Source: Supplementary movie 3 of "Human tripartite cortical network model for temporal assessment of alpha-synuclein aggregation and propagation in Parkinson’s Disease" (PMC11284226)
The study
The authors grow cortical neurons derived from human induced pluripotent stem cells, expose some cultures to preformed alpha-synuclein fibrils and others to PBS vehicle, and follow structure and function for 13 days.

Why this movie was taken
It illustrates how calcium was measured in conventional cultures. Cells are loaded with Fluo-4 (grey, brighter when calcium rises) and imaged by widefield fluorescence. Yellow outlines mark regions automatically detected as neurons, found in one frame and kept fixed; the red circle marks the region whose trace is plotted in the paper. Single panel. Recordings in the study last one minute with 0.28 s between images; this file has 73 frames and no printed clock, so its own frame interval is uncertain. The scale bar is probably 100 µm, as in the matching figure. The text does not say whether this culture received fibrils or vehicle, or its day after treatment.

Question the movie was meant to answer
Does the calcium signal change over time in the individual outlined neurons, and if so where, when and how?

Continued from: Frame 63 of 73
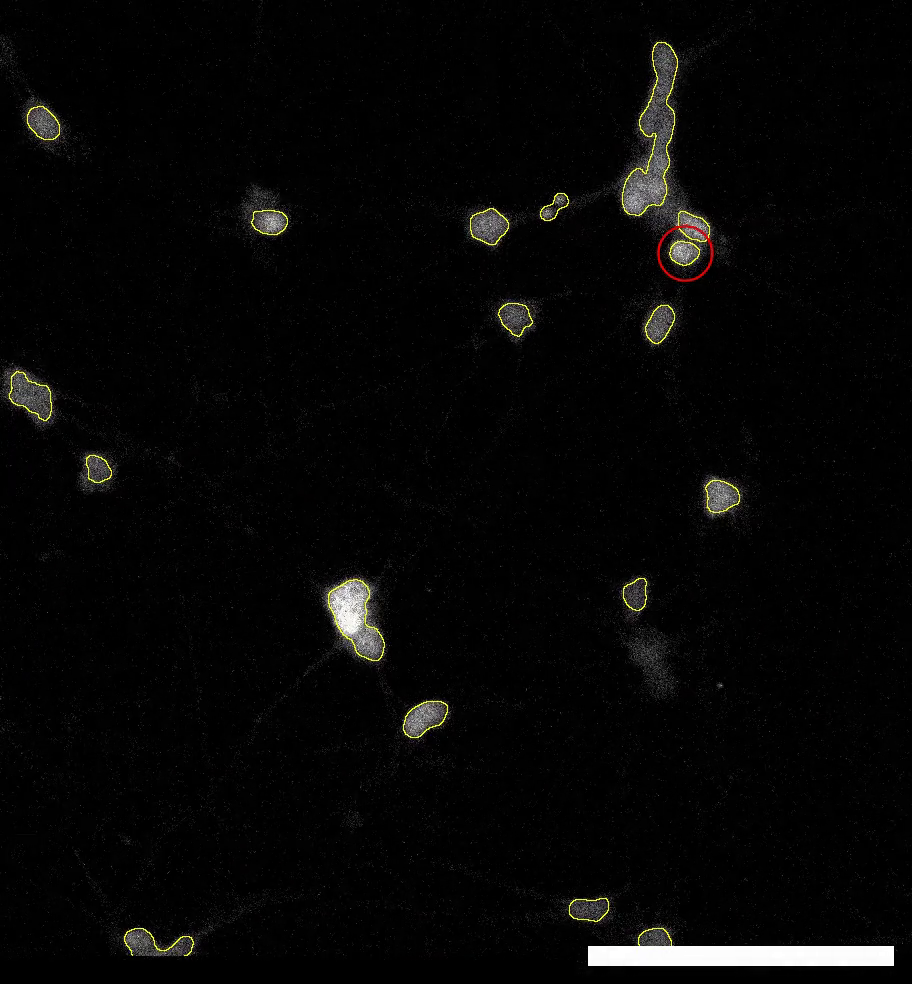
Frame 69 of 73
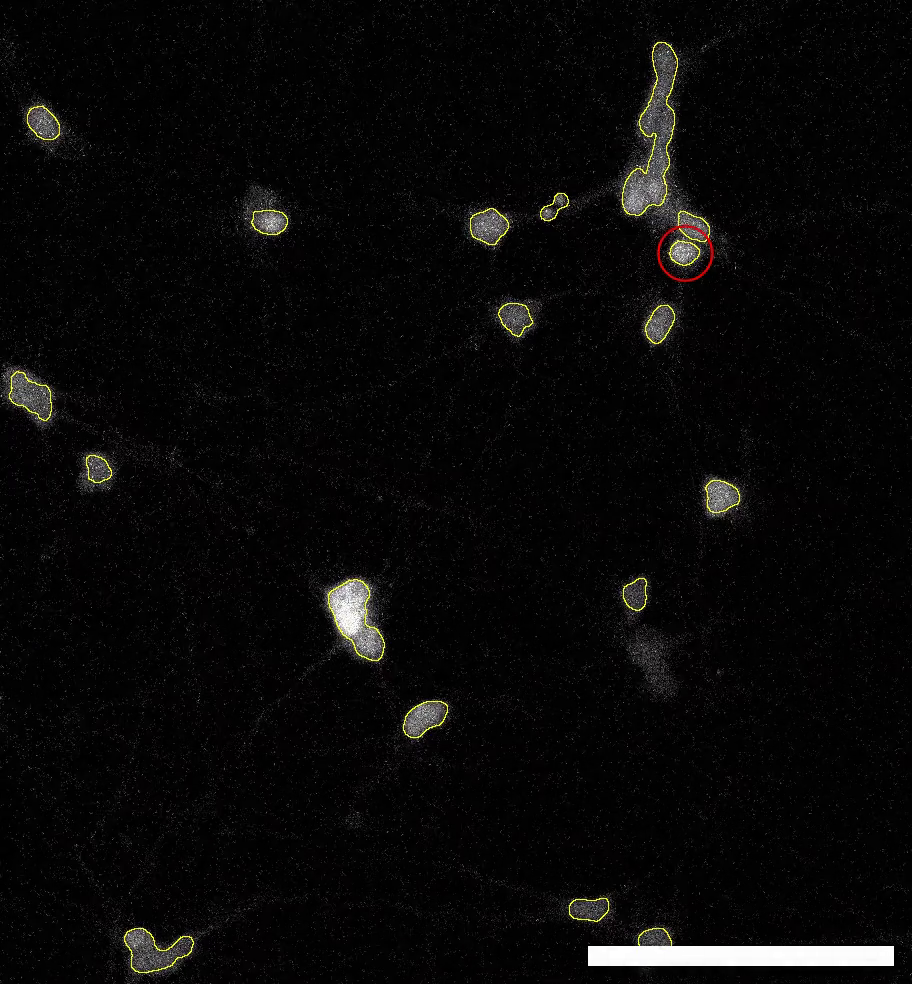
The circled neuron clears most of its ninth transient and then fires a tenth, the largest so far. Its soma is close to rest by frame 65, jumps at 66 with nearly twice the usual gain, holds at 67, and fades only partly through 68 and 69. The stronger peak and longer tail fit a burst with more spikes, or further spikes during the decay, which give pumps and exchangers more calcium to remove. The background is also grainier and slightly brighter at 69, but that lifts quiet cells by only a few per cent. An onset only three frames after the last further supports irregular bursting rather than slowing.

The outlined cell touching it behaves oppositely: it stays raised to 65, then loses calcium from 66 on, just as the circled neuron jumps. Light spilling from one cell into the other's outline is therefore small, and the two control their calcium separately.

The upper soma of the touching pair keeps its high load without a peak at 66, although part of it is near the display limit. The lower soma still does not follow, and no network-wide burst appears.

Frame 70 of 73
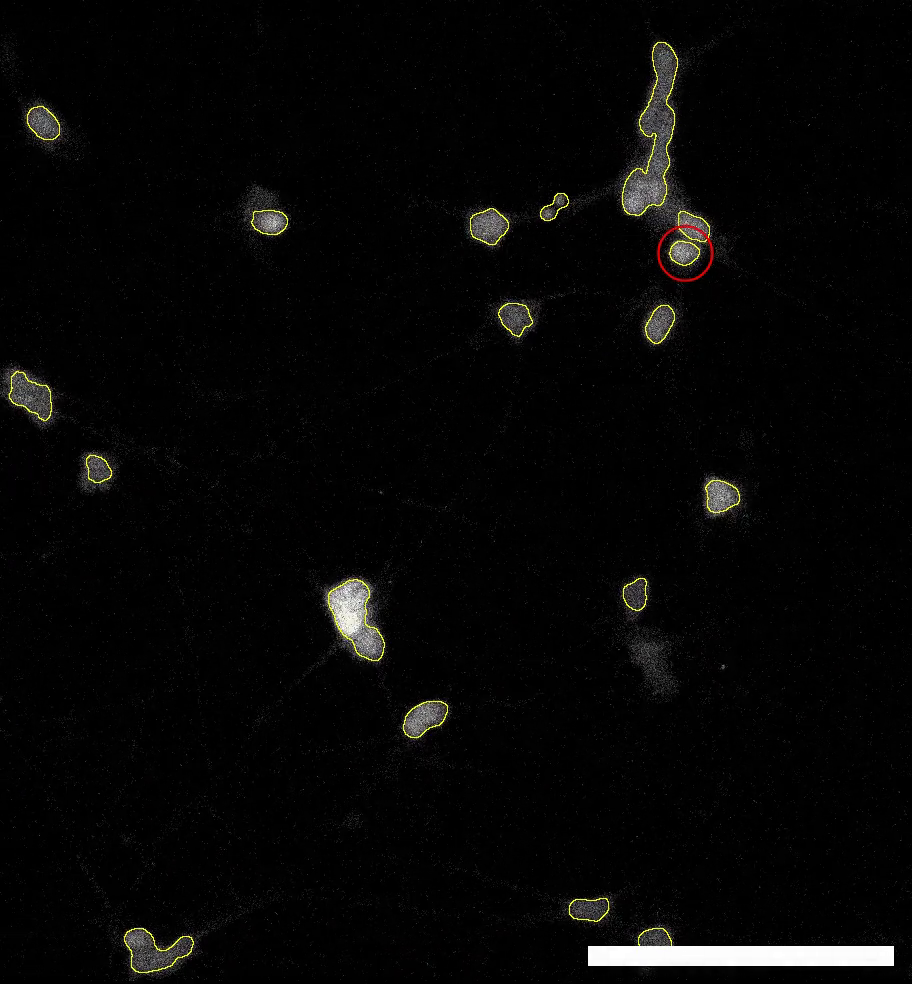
The circled neuron goes on clearing the calcium from its tenth transient. Its soma loses roughly a third of the gain it still held but remains brighter than the cell touching it, so pumps and exchangers are still catching up with that larger load. The touching cell and the oval cell below barely change. Background grain also drops in this frame, which takes only a few per cent off quiet cells, so most of the circled neuron's fall is real clearance.

The upper soma of the touching pair keeps its high calcium load, and the lower soma is nearly unchanged. Slightly less of the upper soma reaches the display limit, but the loss is close to the frame-to-frame flicker and does not show that the plateau is ending. No other outlined neuron starts a transient.

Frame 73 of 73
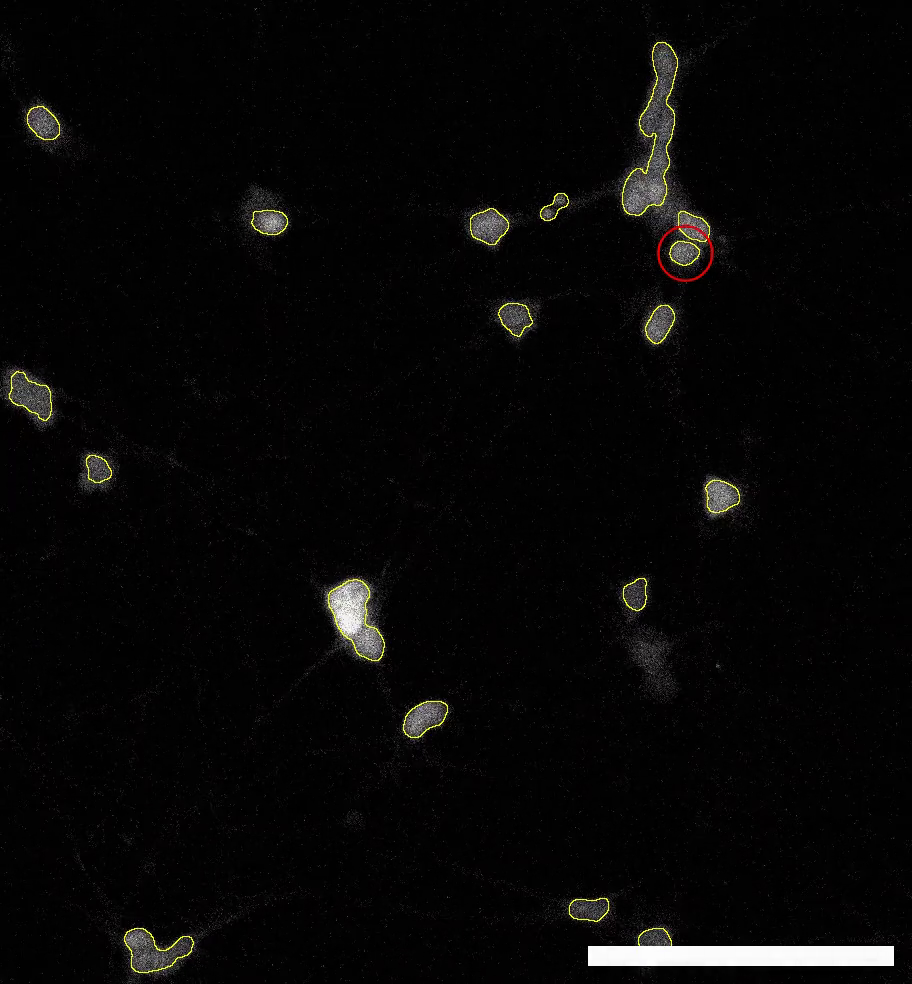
The circled neuron clears most of what remains of its tenth transient. Its soma fades gradually through frames 71 and 72 and is close to the level of the cell touching it by 73, though still a little above its own rest. This decay is slower than after most earlier bursts, as expected if pumps and exchangers had more calcium to remove. No outlined neuron starts a new transient, and the upper soma of the touching pair still holds its load beside the dim lower one.

Across the recording, calcium changes in several neurons and in different ways. The circled one shows brief, irregular bursts. The upper soma stacks its rises into a plateau at about twice its starting level. The cell touching the circled neuron rises and falls repeatedly on a slow swell, the oval neuron beside the pair makes slow early transients, and one cluster lobe makes a single long one. An isolated triangular soma nearly doubles its signal without steps. A few onsets overlap, but none is shared by the whole field. Largely independent activity fits best, and without the treatment or a comparison culture it cannot be linked to alpha-synuclein fibrils.

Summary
Neurons keep resting calcium low by balancing entry against pumps and exchangers. In general, spikes open voltage-gated channels, and glutamate receptors and internal stores can add calcium, so Fluo-4 brightens quickly and fades as calcium is removed. The circled neuron showed ten brief transients, with onsets at frames 9, 12, 18, 24, 33, 42, 50, 58, 63 and 66. After most, about half the gain was gone by the next frame; the largest, the tenth, cleared more slowly. The upper soma of the touching pair rose at 10 and cleared, rose again at 18 and 21, then stacked further rises into a plateau from about 36 to the end, near twice its starting level. Its lower partner stayed within a few per cent. The outlined cell touching the circled neuron, the oval neuron beside the pair and one cluster lobe had transients of their own. No network-wide burst appeared. Repeated spiking probably drove the fast events, but no voltage was recorded. A one-minute recording at 0.28 s holds about 214 images, so 73 frames would fit every third one (about 0.84 s); at 0.28 s the file would cover only 20 s.

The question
Yes, calcium changes in several outlined regions, each with its own time course. The circled neuron bursts briefly and irregularly. The pair changes only in its upper soma (compare 8, 10, 17, 18 and 36). The cell touching the circled neuron jumps at 10, rises again at 14 and 21 to 23, climbs to nearly double its low level by 47 and 48, falls to 61, and rises once more to 65. The oval neuron falls until 7, peaks at 10, and peaks again near 19 and 30 with less gain. The cluster's leftmost lower lobe jumps at 52, peaks near 56 and clears from 61. The polygonal neuron makes one small rise at 24 and 25. A triangular isolated soma nearly doubles without steps, and some other somata gain more weakly. A few cells show little change. Some onsets fall close together (8 to 10, 18, 24 and 25), but across the recording the circled neuron's onsets do not match those of the others more than chance would allow. Exact durations, causes, small events and any fibril effect remain unresolved.

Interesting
First, the upper soma keeps a calcium plateau while the circled neuron recovers between bursts. It could reflect sustained spiking, slow removal, store release or injury; part of the soma is near the display limit, which could hide peaks. I am confident of the plateau but not its cause. Patch recording, tetrodotoxin to block sodium spikes, store blockers and a later viability stain would separate these.

Second, signal drifts in opposite directions in different places: the triangular soma gains steadily, while the tiny paired spots on the neurite lose more than half. Bleaching alone cannot do both, and the triangular soma's blur does not change. Slow calcium change, dye processing or dye loss are possible. Fluo-4 itself can provoke slow calcium spikes in suprachiasmatic neurons by chelating calcium (PMC2835761), though whether it does so here is unknown. A ratiometric or protein calcium sensor with a membrane or tubulin label would test this.

Third, touching cells behave differently: the two somata of the pair share an outline, yet only one rises, and the cell touching the circled neuron falls just as that neuron makes its largest rise. Little calcium seems to pass between them. I am fairly confident that they are separate cells. Nuclear staining would confirm this, paired recording or dye transfer would test coupling, and separate outlines would show how much the averaged traces hide.

